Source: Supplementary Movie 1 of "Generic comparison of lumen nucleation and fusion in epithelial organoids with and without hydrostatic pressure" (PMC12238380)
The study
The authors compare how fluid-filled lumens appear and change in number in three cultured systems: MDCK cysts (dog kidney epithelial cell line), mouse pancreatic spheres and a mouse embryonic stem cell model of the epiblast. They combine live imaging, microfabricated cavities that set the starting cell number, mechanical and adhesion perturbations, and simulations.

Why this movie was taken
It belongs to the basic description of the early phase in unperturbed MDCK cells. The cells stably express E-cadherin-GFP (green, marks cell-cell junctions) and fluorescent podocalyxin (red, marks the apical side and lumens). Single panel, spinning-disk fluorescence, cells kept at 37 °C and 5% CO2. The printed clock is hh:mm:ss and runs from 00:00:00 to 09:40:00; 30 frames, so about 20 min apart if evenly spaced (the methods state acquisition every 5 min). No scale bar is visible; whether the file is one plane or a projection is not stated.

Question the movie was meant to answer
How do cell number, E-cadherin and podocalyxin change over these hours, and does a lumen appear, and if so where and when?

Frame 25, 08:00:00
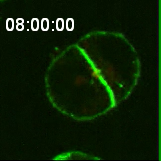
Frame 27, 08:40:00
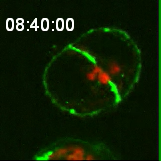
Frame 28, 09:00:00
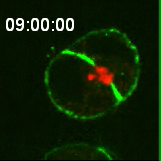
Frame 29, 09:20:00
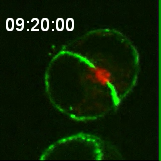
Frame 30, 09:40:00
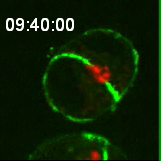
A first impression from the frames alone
The daughters' contact grows from one edge only while the other edge stays put. Frames: from 8:40 the longer E-cadherin segment lengthens by about a third and its free end travels around the sister, while the shorter segment keeps nearly the same length and its end hardly moves. The line joining the two ends therefore turns and the apical site becomes off-centre without clearly moving itself. The outer daughter's free cortex beside the advancing edge is E-cadherin-poor, and the shorter segment is thicker; at 9:40 a small E-cadherin tail projects beyond the fixed edge. Established: MDCK doublets can rotate and bend their interface, and junction edges move with local tension. Inference: one daughter may have a polarised, migratory front that wraps its sister while a tether pins the other edge, giving the bow. Tilt of the doublet in depth could produce the same picture.

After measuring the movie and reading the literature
Sister cells' shared wall bends while edges shift unequally
In one pair of kidney cells just after division, one end of their shared wall swept around one cell much further than the other end did, and the movie cannot tell whether the pair was turning while the wall bulged, tilting in depth, or one cell was creeping over the other.

Limits first: this is 1 post-division doublet, with no 3D data and no cytoskeletal marker. The one independent test of turning that could be run was inconclusive.

After division the two MDCK daughters share a straight, E-cadherin-rich contact. Apical material reaches it by 08:00-08:20, and from 08:40 the contact bows into the upper-right daughter while its upper-left edge sweeps around the lower-left one. The inequality is real: from frame 26 to 30 one edge moves about 23 px about the doublet centre and the other about 6 px. The contact lengthens from 70 to 85 px and its bow grows from 3 to 15 px.

Several details change its meaning. The longer segment grows 25% from frame 27 but only 9% from frame 26, and much of the added length is apical gap. The apical site was already at 0.61 of the contact before the sweep and stays near it, so the sweep did not put it off-centre. E-cadherin-poor cortex flanks the moving edge on one daughter and the quieter edge on the other, though the latter baseline is noisy.

Both edges turn in one sense, by 34 and 9 degrees. About 22 degrees of turning plus a symmetric bulge of 12 degrees reproduces them, but that fits two unknowns to two numbers. The outline turns only 9-11 degrees from frame 26, and just 6 by major axis from frame 25; cortical texture gives no usable answer. So real asymmetry of the edges may remain. Depth tilt is also open: the neighbour changes abruptly between frames, although the daughters' sections stay steady.

Movie 2, a pair that met rather than divided, is the only comparison. Its two segments stay alike (0 of 1 for one-sided segment growth), yet its upper endpoint jumps about 12 px in one uncorrected step while the lower moves about 2 px, which weakly favours unequal edges.

Fig. 3b shows this doublet with a bowed contact but uses it for lumen nucleation. By eye its last two panels match movie frames 27 and 28, so its times disagree with the movie's. The text and supplement passages searched do not discuss edge movement. Supplementary Fig. 3a was not viewed.

Verdict: unequal edge movement is seen in this doublet; its cause is untested. Turning with interface bending is my preferred account at about 50%; a migratory front with a tether is neither shown nor excluded. The nearest opened paper (PMC13553070) covers the same stage but, in the passages read, not this motion. Volumetric imaging at 5 min, tracking both edges against the outer surface in several doublets, would decide.

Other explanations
1. Depth tilt or changing plane, about 25%. FOR: the neighbour below changes drastically between consecutive frames 27-30; plane or projection is not stated. AGAINST: the daughters' cross-sections stay similar, 2860 to 2910 and 3246 to 3280 px, frames 26 to 30, but that does not exclude rotation about the doublet's long axis.
2. One daughter wraps its sister, other edge tethered, about 20%. FOR: A leads even after subtracting the outline rotation; outer cortex beside A is E-cadherin-poor; Movie 2 has one step of unequal edge shift (a check endpoints). AGAINST: B also turns about 9 deg; cortex beside B on the other daughter is also poor; no front, tether, tension or actin is imaged.
3. Endpoint misplacement, about 5%. AGAINST: 23 px exceeds the few-pixel picking error.
Rigid rotation alone does not fit: the contact lengthens and bows.

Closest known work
Nearest opened: PMC13553070 (keyword passages), live MDCK doublets in Matrigel with apical-marker delivery to the middle membrane after division. Same cells and stage; the passages read do not describe contact bowing or unequal edges. PMC10039078 (keyword passages): coherent rotation of multicellular spheroids; same kind of motion, much larger system. PMC11609601 and PMC4822036: abstracts only, two-cell-stage polarity. From memory only, untested: Lu et al., Nature Physics 2024, MDCK doublet rotation with curved interfaces from the same group; not returned by my searches. Left as new against the opened papers: only the unequal movement of the two contact edges in one doublet, and that may be covered by the paper recalled.

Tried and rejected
Outer-cortex texture as rotation tracker: inconsistent. Extracellular specks as landmarks: number and position vary. Daughter-centroid axis (32 to 46 deg): same sense but depends on the contact. Apical shift caused by edge advance: rejected by the fraction. Movies 3-5: no comparable contact. Simulations not opened.

